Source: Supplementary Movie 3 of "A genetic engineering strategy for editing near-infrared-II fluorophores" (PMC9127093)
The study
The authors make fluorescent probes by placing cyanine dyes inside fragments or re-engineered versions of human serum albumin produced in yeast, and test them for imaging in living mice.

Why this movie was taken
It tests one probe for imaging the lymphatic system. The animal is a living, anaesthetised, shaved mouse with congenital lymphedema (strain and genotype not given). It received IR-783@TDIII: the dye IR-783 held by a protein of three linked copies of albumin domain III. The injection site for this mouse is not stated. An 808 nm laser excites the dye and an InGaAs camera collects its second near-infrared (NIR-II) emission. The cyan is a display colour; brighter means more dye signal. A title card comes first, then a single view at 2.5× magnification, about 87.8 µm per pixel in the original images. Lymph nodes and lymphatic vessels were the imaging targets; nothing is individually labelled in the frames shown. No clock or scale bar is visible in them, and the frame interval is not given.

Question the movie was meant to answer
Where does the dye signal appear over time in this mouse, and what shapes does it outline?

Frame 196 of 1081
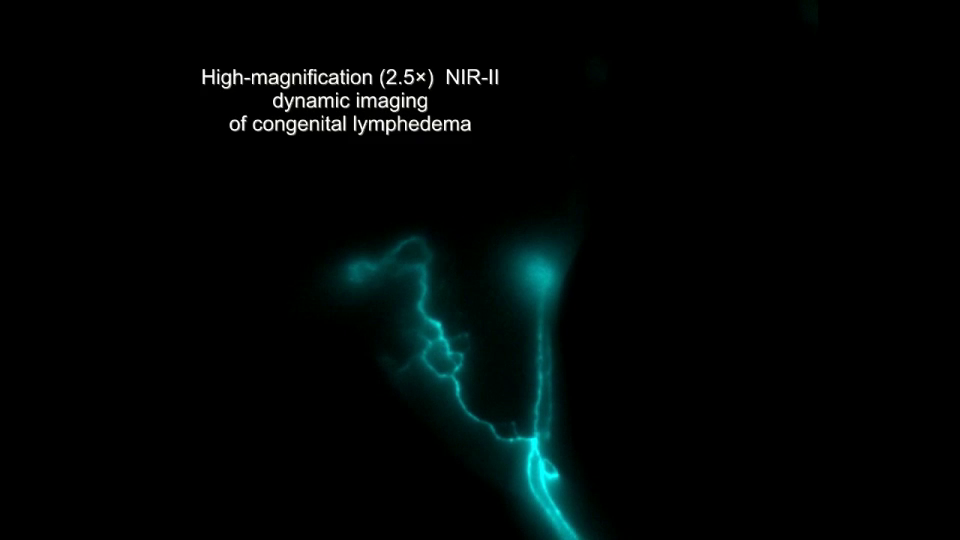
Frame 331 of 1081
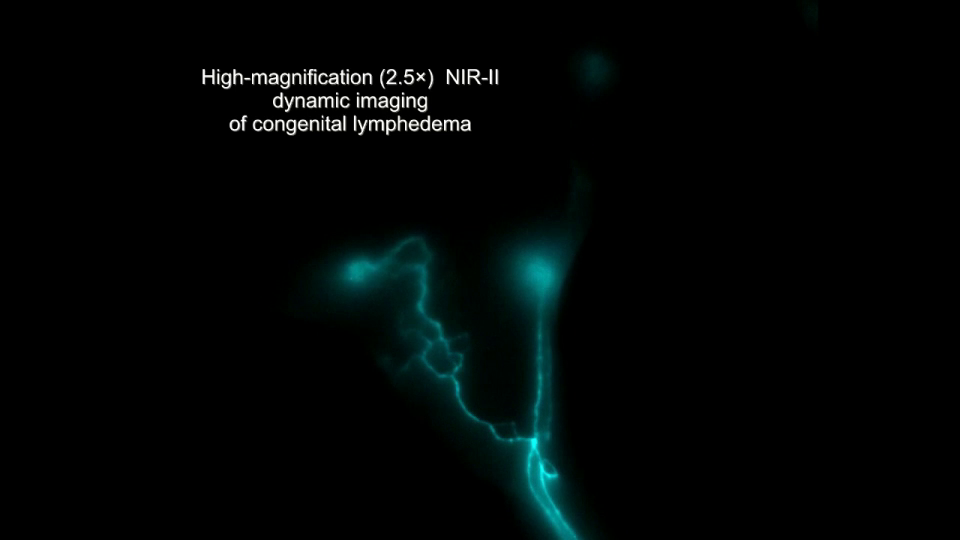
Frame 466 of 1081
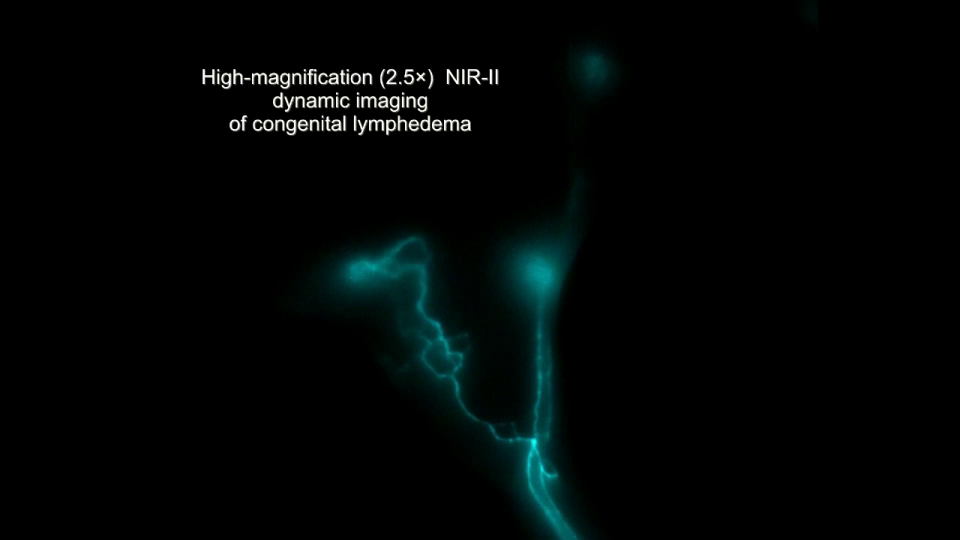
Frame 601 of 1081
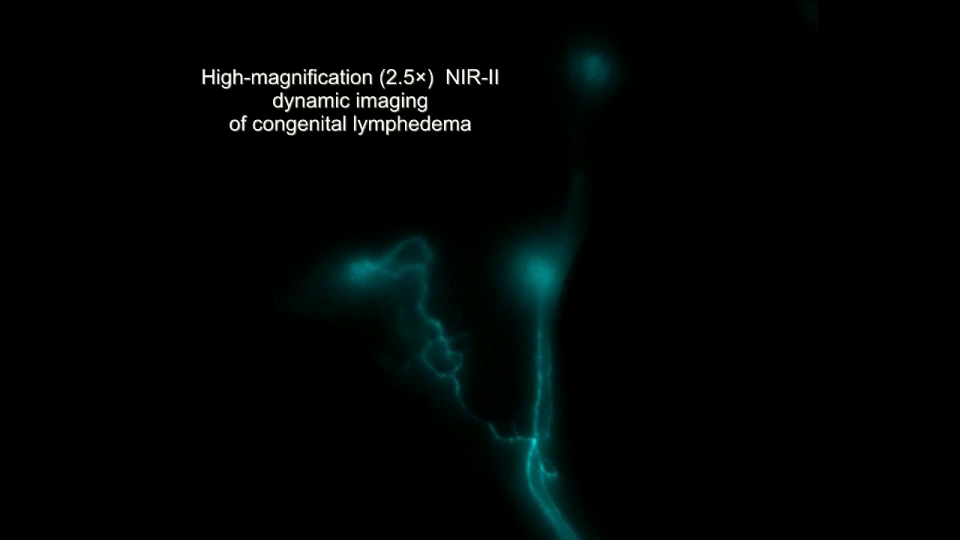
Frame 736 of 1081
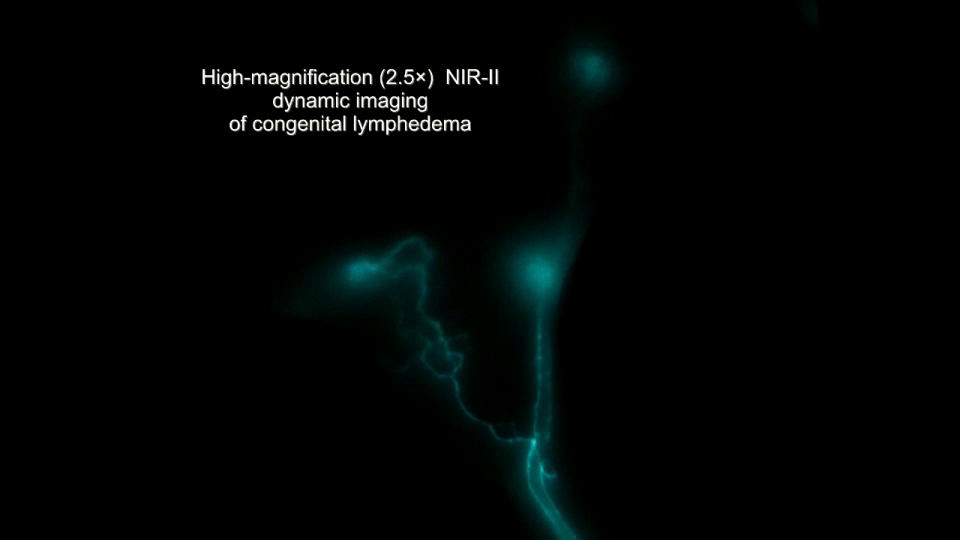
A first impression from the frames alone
The post-nodal rhythm slows progressively as the upstream trunk dims. The fill peaks recorded in the notes are near 225, 263, 301, 343, 391, 437, 481, 525, 573, 619, 669 and 721; the summary ends the series at 787. The early intervals are about 38-42 frames, the middle ones about 44-48, and the later ones 50-52, with a last gap of about 66. The summary's average of 46 hides this drift. Over the same span the trunk loses much of its signal while the animal lies nearly still. Collecting lymphatics are known to pump faster when stretched, so falling preload could slow the pump. Deepening anaesthesia or cooling would also slow it. If real, one recording contains a load-to-rate relation for a diseased collector. The trunk signal reports dye, not pressure, so the link to preload is a guess. The last gap could also hide a missed weak beat.

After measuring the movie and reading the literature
Downstream lymph vessel slows; lower trunk quickens
In one mouse, a lymph vessel beyond a lymph node filled and emptied more and more slowly while a lower stretch of the trunk leading towards that node pulsed faster over the same frames, so cooling, deeper anaesthesia or an uneven movie clock alone cannot explain the slowing.

This is one mouse with no clock, no pressure or diameter reading and no healthy control, so no cause can be tested.

The vessel beyond the first bright node (probably popliteal, inferred) fills and empties rhythmically. Threshold detection found 14 cycles, and the slowing is real: intervals go from 36 to 54 frames and then 72, with a slope significant with or without the last gap and visible in autocorrelation without peak picking. It is not a steady ramp: it rises until about frame 350, is flat to about 677, then lengthens again. The final gap is one slow fill with no hidden dip. The animal moved little before frame 825.

The proposed link to load is not supported. The interval tracks trunk dye (rho -0.89), but both trend with time; after detrending the link is not significant, and dye in the post-nodal vessel itself was rising. A lower segment of the trunk also oscillates, and in the same frames it speeds up, from about 46 to 26 frames per cycle; a dimmer halo beside it broadly agrees. The slopes are -2.5 and +2.7 frames per 100 frames. Of seven upstream boxes, all slope downward but only three significantly; the upper trunk next to the node shows no clear trend. So the claim covers that lower segment, not the whole feeding vessel. Even so, one temperature, one anaesthetic depth and one frame clock cannot alone push two segments in opposite directions.

At about frame 823 the trunk suddenly doubles in brightness and dye surges through the node. The post-nodal vessel then stays full: ripple falls from 0.33 to 0.012. Ripple fell in most other vessels too, two- to four-fold in several, so this is a stronger case of a wider change. The surge may be a handling event, and a bright vessel may hide weak beats.

The best reading is that rate is set locally. Isolated vessels slow or stop under imposed flow and quicken with pressure, and rat tail vessels slow after tracer arrival. Flow inhibition is possible but inferred. Left-side vessels also slow or become irregular, so slowing by itself is ordinary; the opposite drift is what is left as possibly new.

The source paper uses this movie for vessel anatomy; the passages found and Fig. 6g-i contain no rhythm. The other two movies contain no lymphatics. A real test needs timed frames, several mice, and diameter traces on both sides of the node.

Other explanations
1. Falling preload slows the post-nodal pump (first reader): about 10%. For: interval tracks trunk dye, rho -0.89; pressure is known to raise frequency. Against: not significant after detrending (+0.27, p=0.37; without the last gap -0.51, p=0.09, which leans the proposed way's opposite-free sign, that is, it still allows a weak load link); local post-nodal dye rose and correlates equally (+0.89); the dimming lower trunk quickens; refilling did not bring back a faster visible rhythm. A pressure fall only beyond the node is untested.
2. Cooling or deepening anaesthesia as sole cause: about 5%. For: several left-side vessels also slow. Against: the lower trunk quickens. Segments could differ in sensitivity.
3. Variable frame interval or playback as sole cause: under 3%; it would stretch both rhythms alike.
4. Missed beats: under 5% post-nodal (no dip in the last fill). For the trunk, clipping early (10.5% of bright pixels at frame 71, 1.2% at 301) could hide beats, but intervals shorten smoothly rather than halving and the dimmer halo agrees.
5. Timing shifted by rising dye above a black display floor: about 5%; troughs and half-falls agree with peaks.
6. The trunk box mixes parallel vessels, so its quickening is a composite rhythm: about 20%. The right vessel alone gives p=0.57 at one threshold and p=0.046 at another.

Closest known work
Nearest: PMC3744037 (opened), rat tail NIR imaging; packet frequency peaks at dye arrival then tapers in the dominant vessel. Same: rate falls after tracer arrival, so the slowing alone is ordinary. Left as new: one segment quickening while another beyond a node slows, in one animal.
PMC12148206 (opened): isolated rat mesenteric vessels; pressure raises frequency, imposed flow lowers amplitude and frequency. Same principle; not in vivo, no node.
PMC6456495 (opened): shear ramps slow isolated rat thoracic duct; entrainment including half-rate contraction. Same direction as the post-nodal slowing; isolated vessel.
PMC13568506 (opened): anaesthetic and sex alter rat packet frequency; a confounder here; no across-node drift in the passages read.
PMC5935665 (opened): mouse hindlimb routes, popliteal to sciatic node; fits the anatomy; no rate comparison in the passages read.
PMC11425400 (opened): SWIR lymphatic function in rats; no across-node comparison in the passages read.

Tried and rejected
Breathing as an internal clock: centroid jitter gave no stable respiratory peak. A gap-by-gap load relation did not survive detrending. Quickening of the whole trunk is rejected: 4 of 7 upstream boxes show no significant trend, and at a stricter threshold the halo, right vessel and others skip beats. Halo peaks are noisier (p=0.016) than its troughs (p=0.0005). Left-side loop (42, 42, 66, 112, 56, 76, 66, 152) and left node (48, 34, 40, 64, 136, 42, 134, 142) lengthen or turn irregular, so slowing is not unique to the post-nodal vessel. Part of the a check output (near-node and ridge-minus-flank boxes) was cut off and is not used. The last search was refused, quota spent.

